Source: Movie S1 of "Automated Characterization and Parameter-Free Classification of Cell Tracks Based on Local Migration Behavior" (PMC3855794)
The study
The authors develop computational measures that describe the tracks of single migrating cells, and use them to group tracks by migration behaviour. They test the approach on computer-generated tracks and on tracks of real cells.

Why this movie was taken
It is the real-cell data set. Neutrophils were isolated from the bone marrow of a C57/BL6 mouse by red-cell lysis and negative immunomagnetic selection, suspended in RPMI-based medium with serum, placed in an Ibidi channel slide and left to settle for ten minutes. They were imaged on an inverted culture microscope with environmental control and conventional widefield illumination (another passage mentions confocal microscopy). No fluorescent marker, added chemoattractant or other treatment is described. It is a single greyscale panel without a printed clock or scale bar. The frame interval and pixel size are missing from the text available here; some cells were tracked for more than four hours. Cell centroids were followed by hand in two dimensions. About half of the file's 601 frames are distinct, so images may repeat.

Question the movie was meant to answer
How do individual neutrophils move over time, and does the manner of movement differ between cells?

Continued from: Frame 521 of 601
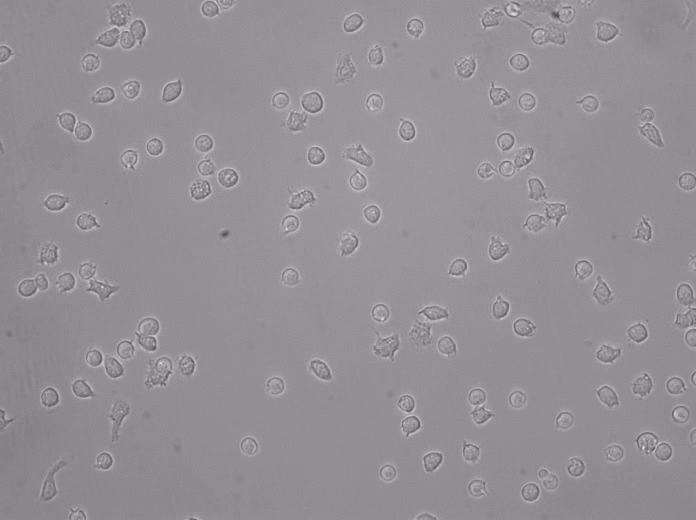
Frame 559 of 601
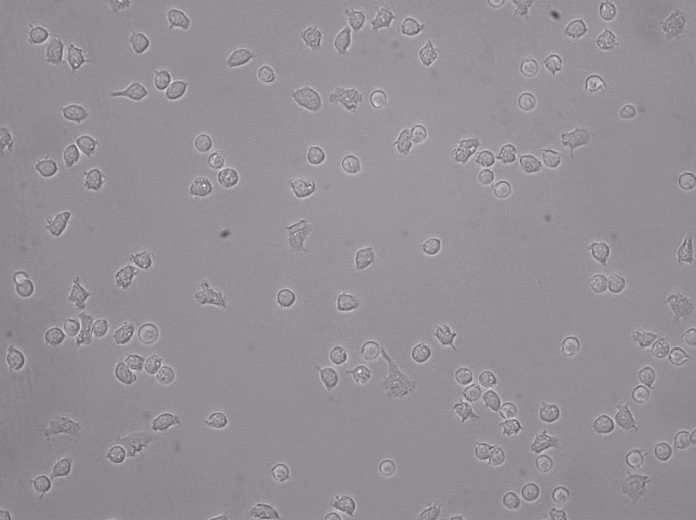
Rear anchorage still limits how far some of these neutrophils get once they have formed a front. The broad sheet below the centre stays nearly in place for most of the interval, then its body shifts about one diameter away while a long taper stretches back toward a round cell. Actin spreading has probably become biased to one side, with rear adhesions lagging. The lower-left tapered cell does the opposite: its body barely moves until late, then shifts to near the taper's tip, as if reeled in.

The lobed cell at lower right takes its remaining lobe back within a few frames and stays whole as an ordinary round cell. Its blebbing was therefore reversible, and apoptosis or division is unlikely.

Contacts also increase late. A small group right of the upper centre grows to a row of about eight cells, and another chain of about seven assembles below after an earlier cluster there loosened. My judgement that lasting attraction is unlikely is therefore less secure: released signals or adhesion could gather these cells, though chance encounters remain possible. At far right, a ragged cell leaves a three-cell contact and flattens into a persistent sheet, while the round group left of the upper centre scarcely moves, so the rise in contacts is local.

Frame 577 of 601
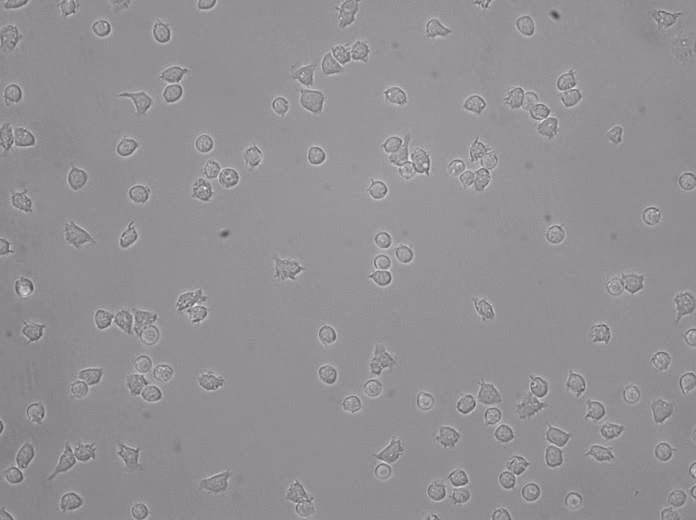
Clustering among these neutrophils is dynamic: they exchange contacts instead of building one growing aggregate. The row of about eight right of the upper centre rearranges into two compact groups, while the chain below it loosens into scattered cells and pairs. Another group assembles toward the upper right, where round cells had been apart. Local attraction or adhesion is still possible, but the chain's loss argues against a steadily strengthening field-wide signal.

Near the centre, a round and a ragged cell touch and then part. The round one apparently travels about five diameters to join a loose group of four, while the ragged one crawls away sideways. Their diverging paths fit self-generated polarity.

The tapered sheet below the centre contracts early toward its taper, then stays near the tip as a smaller spiky body. My reading of its earlier shift as a forming front now looks weak; anchorage and probable myosin contraction cancelled that advance. The round group left of the upper centre barely moves.

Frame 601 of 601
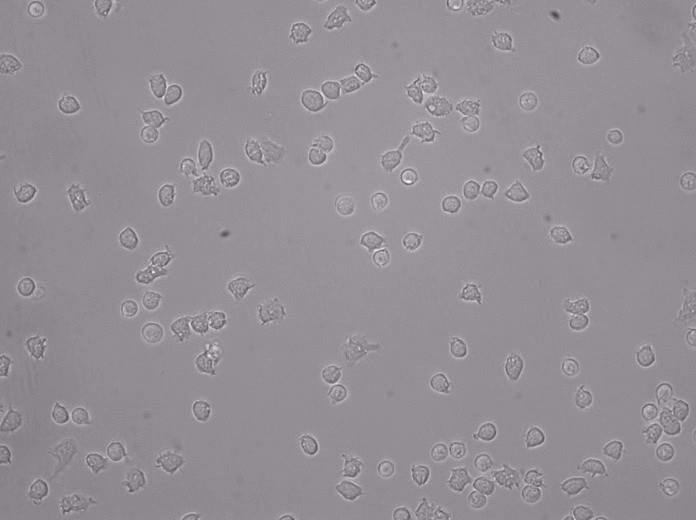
The neutrophils end the movie still exchanging contacts, with rear anchorage and mobile neighbours side by side. The two compact groups right of the upper centre loosen into pairs, a short row and single cells, while a new cluster of roughly seven gathers near the lower right from about mid-interval, so adhesion or attraction can only be local and temporary. About seven in ten tracked cells now shift more than one diameter within twenty frames, against about one in eight at the start.

In the first group, a round cell appears to pass across a tailed cell, brightening where they overlap, then slides off as its normal contrast returns. The tailed cell keeps its body and process almost in place throughout, probably held by persistent adhesions. Here overlap explains the brightness; the earlier refractile ball and lobed cell were different, each a single cell that blebbed and then recovered its ordinary outline.

The spiky cell below the centre re-flattens into a broad sheet, shifting only about a diameter, while a round cell on the left barely moves. Cells therefore do differ in their migration, but each can also change state, so single moments poorly classify them.

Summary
These neutrophils probably move by coupling actin-driven protrusion at the front to myosin contraction and adhesion release at the rear. None of these molecules is labelled, and without a printed clock or known interval, times are frame numbers.

At frame 1 most cells were round and smooth, and only a minority were polarised. Two kinds of movement then ran together. Cells that travelled while staying smooth nearly all glided one way (30 of 32 track segments between frames 1 and 397), which points to passive drift of weakly attached cells. Ragged cells crawled in all directions, around neighbours and against the drift, as seen by frames 75–187, in the opposite runs by 267 and in the sustained crawls by 307, so their polarity is probably self-generated.

The main change is a gradual activation. About one cell in eight shifted more than a diameter within twenty frames at the start, and about one in sixteen near frame 61; this rose to about a quarter by 241, over half by 481 and about seven in ten by 571–591. Anchored rears cancelled the advances of some cells (397–429, 469–577), while some sheet-like cells travelled (495–521). Contacts formed and dissolved, with rows assembling by 559 and loosening by 577–601. At least three cells blebbed strongly and recovered (339–361, 405–433, 495–529). Focus changes at 189 and 421 are momentary and leave the motion record continuous.

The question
The movie answers this partly. Individual neutrophils alternate between resting, reshaping in place, crawling and tethered extension, and their paths often bend or reverse. Resting becomes rarer as the movie goes on.

Cells do differ over the same interval. In frames 191–267, two cells crossed about eight to nine diameters in opposite directions while a nearby pair stayed still and another cell bristled in place. In 307–351, one cell waited before running off. Shape predicts travel poorly: a flat sheet stayed put in 429–469, whereas another moved in 495–521.

The movie does not show whether these are stable cell types or temporary states. Speeds in real units are unavailable, identities can be lost in contacts, and drift adds to some tracks, so smooth gliding should not be classed as migration without a flow control.

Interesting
1. Irregular outlines rise from about four in ten isolated cells at frame 1 to nearly nine in ten at 601, alongside the rise in movement. This could mean gradual activation by the surface, serum or secreted signals. I am confident of the trend if frames are evenly spaced, but not of its cause. Varying cell density and coating, adding conditioned medium and blocking the LTB4 receptor BLT1 would separate these; LTB4 is a known swarming signal (PMC7372224).

2. Some bodies return to a nearly fixed tail tip (421–429, 469–521), suggesting that rear adhesion can outlast the front's grip. I am confident of the retractions, less so of the mechanism. Neutrophils lacking filamin-A fail to retract the uropod because RhoA–myosin contraction is weakened (PMC3808352). Imaging contacts by interference reflection or TIRF, with β2-integrin blockade or ROCK inhibition, would test it here.

3. Strong blebbing was reversible in these cells, so it need not mean death. I am confident of the recoveries, but not of the trigger. Blebs are inflated by actomyosin pressure (PMC3989058), so myosin inhibition and a viability dye would test it.

4. A few round cells stay almost in place, including a large one above the centre that was angular at frame 1 but round by 189. They could be immature or contaminating cells, or neutrophils at rest. Size alone showed no clear link with displacement in frames 191–267. Staining tracked cells for Ly6G, CD11b and CXCR2 would test their identity.

